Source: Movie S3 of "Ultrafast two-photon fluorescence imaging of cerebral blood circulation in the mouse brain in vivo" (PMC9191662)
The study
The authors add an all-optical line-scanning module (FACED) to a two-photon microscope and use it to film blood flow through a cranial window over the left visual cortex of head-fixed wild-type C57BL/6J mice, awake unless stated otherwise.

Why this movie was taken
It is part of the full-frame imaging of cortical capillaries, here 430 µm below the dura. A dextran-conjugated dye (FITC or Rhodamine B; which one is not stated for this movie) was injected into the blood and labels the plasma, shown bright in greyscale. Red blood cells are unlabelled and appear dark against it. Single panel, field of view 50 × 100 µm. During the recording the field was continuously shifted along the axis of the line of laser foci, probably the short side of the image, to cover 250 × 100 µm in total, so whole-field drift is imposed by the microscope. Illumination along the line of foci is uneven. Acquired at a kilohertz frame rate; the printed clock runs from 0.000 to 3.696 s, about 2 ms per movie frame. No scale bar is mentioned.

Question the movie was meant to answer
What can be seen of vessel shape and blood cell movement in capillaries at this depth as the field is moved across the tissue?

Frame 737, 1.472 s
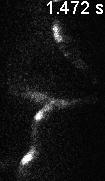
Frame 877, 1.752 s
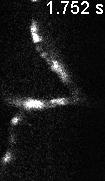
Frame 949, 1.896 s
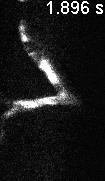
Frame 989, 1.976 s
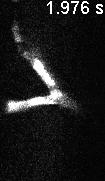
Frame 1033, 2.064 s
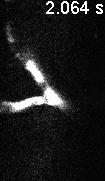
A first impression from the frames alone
Plasma pocket held between two persistently dim stretches, a possible short stall. Frames: from about 1.38 s, and most clearly at 1.69-1.90 s, a bright segment roughly 10 µm long keeps its place in the tissue. A dim neck lies below it. Above it is another dim stretch, and beyond that a small lit spot at the field edge that shifts with the tissue. The notes discuss only the lower neck. Meanwhile, cells pass through the limb below every 16-70 ms. Established: single cortical capillaries can stall briefly while neighbours flow. Inference: plasma may be trapped between two plugs (red cells, a leukocyte or platelets). A vessel that rises and dips through the focal plane could look the same. The clock overlay hides part of the upper gap before about 1.6 s.

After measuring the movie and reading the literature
A brain capillary briefly stopped while neighbours flowed
In one deep brain capillary of an awake mouse, blood cells and a pocket of plasma appear to have stood still for at least three quarters of a second while blood kept moving in adjoining vessels, and another movie from the same paper shows this same capillary flowing.

Three things could not be tested: the depth of the vessel during the event, the identity of the dark bodies, and the stretch above the pocket. What follows is one event in one capillary.

A capillary that carries a steady file of cells in another recording appears to have stopped as the field swept past it. With drift removed using other vessels only, a 9 µm bright pocket is followed downstream by a dark stretch, a thin bright sliver and a second dark stretch near a junction. The pocket's lower edge stays put in 121 of 121 images, 0.96 s. Over the 0.77 s with good signal, 0 of 97 images show a cell-sized dip in the pocket. The same measure finds dips in 230 and 179 of 543 images at the same place in Movie S2, and in 7 of 46 in the flowing limb of this movie. Meanwhile cells move at about 0.3 mm/s in three adjoining limbs.

Movie S2 is the useful control: a stationary 5 s recording of the same junction (r 0.87), also shown in Fig. 3G. There the segment flows in 10 of 10 half-second windows, and no pocket position stays on one side of its mean beyond 270 ms. The dim stretches of S3 are bright there, and the main one has the same width in both movies, so it is not simply blurred.

Several measurements go against a perfect stall picture. The dark stretches are only moderately dark, at the 16th-46th percentile of S2, not at its cell level. The second is wider than in S2. The pocket is brighter, and the distal limb darker, than in S2. Focus or illumination therefore differed, and the dim stretches may mix standing cells with haze. The pocket's shallow dips at frames 637, 709 and 733 never reach 0.7. These do not restore cell transits, so I hold a halt at 0.85.

Seen: no cell crosses the pocket and no boundary moves, while neighbours flow. Untested: whether plasma is trapped between two plugs, since only the downstream side is visible; which cells stand there; and why. A lodged cell and pressure from a second inlet (haze near the junction; forked end in Fig. 1D) both fit. Onset and end are outside the interval, so the duration is a lower bound.

The paper plots this capillary flowing and reports reversals elsewhere (Fig. S1); I found no mention of the halt. Brief stalls are well described, nearest in PMC10495839, with a 1.75 s minimum. What remains new is a single finer-timed example.

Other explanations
(a) Vessel weaving through focus (the first reader's rival): 0.08 as the whole explanation. For: focus or illumination of the upper vessel differs between S2 and S3, the second gap is broadened, gaps are only moderately dark, and the paper blames vertical displacement for static stripes. Against: the main gap has unchanged width, and focus cannot remove cell transits from a bright, sharp pocket (0 of 97).
(b) Plasma channel still flowing without cells, as capillary 3 in Fig. 4B (0 cells/s): 0.05. For: the pocket alone would look identical. Against: sliver and dark bodies stand fixed in the lumen just downstream.
(c) Non-vascular bright object: 0.01. S2 shows moving cells and plasma there, with no fixed object.
(d) Frozen frames, or aliasing/blur of fast cells: 0.01. Neighbours move in the same images; no identical consecutive images.
(e) Within a stall, leukocyte or platelet plug rather than red cells: about 0.2; dark lengths of 4-5 µm fit red cells better, no label.

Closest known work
Nearest: PMC10495839 (passages read), Bessel two-photon survey of capillary stalls in mice: red-cell shadows stationary for two or more frames, minimum 1.75 s, most under 8 s, incidence 13% young, 27.5% old. Same: spontaneous brief stall with stationary shadows. Left as new: one event resolved at 8 ms, with individual dark bodies, a plasma pocket, and simultaneous flow beside it, at 430 µm.
PMC12340613 (passages read): brief stalls lower capillary oxygen; not cell-resolved.
PMC6750893 (passages read): the two inlet velocities differ more at convergent than outlets do at divergent bifurcations; time-averaged, no stall in the passages read.
PMC9191662 (source; passages and figures): reversals, no stall found.
PMC9204343, PMC8962364 (search openings only): plugged capillaries after microspheres; stalling after pericyte loss.

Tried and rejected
Geometric dimming alone: tested against Movie S2; not sufficient, though focus or illumination differences do contribute. Self-registration bias: re-registered on lower vessels, edge still fixed. Clipping: 1-7% of pocket-box pixels above 250 in the bright frames. Transit test repeated with two running-mean widths and a local-median version: running-mean dips at frames 609-665 and 1089 follow the illumination ramp, and the local median finds none below 0.7. Chance long plasma gap: longest S2 run 270 ms. Static pocket in other movies: none in S2, S4, S5, S6; the threshold was chosen after seeing S3. In-between frames unavailable. Flux balance of the two inlets was not attempted; 8-9 ms sampling undercounts.

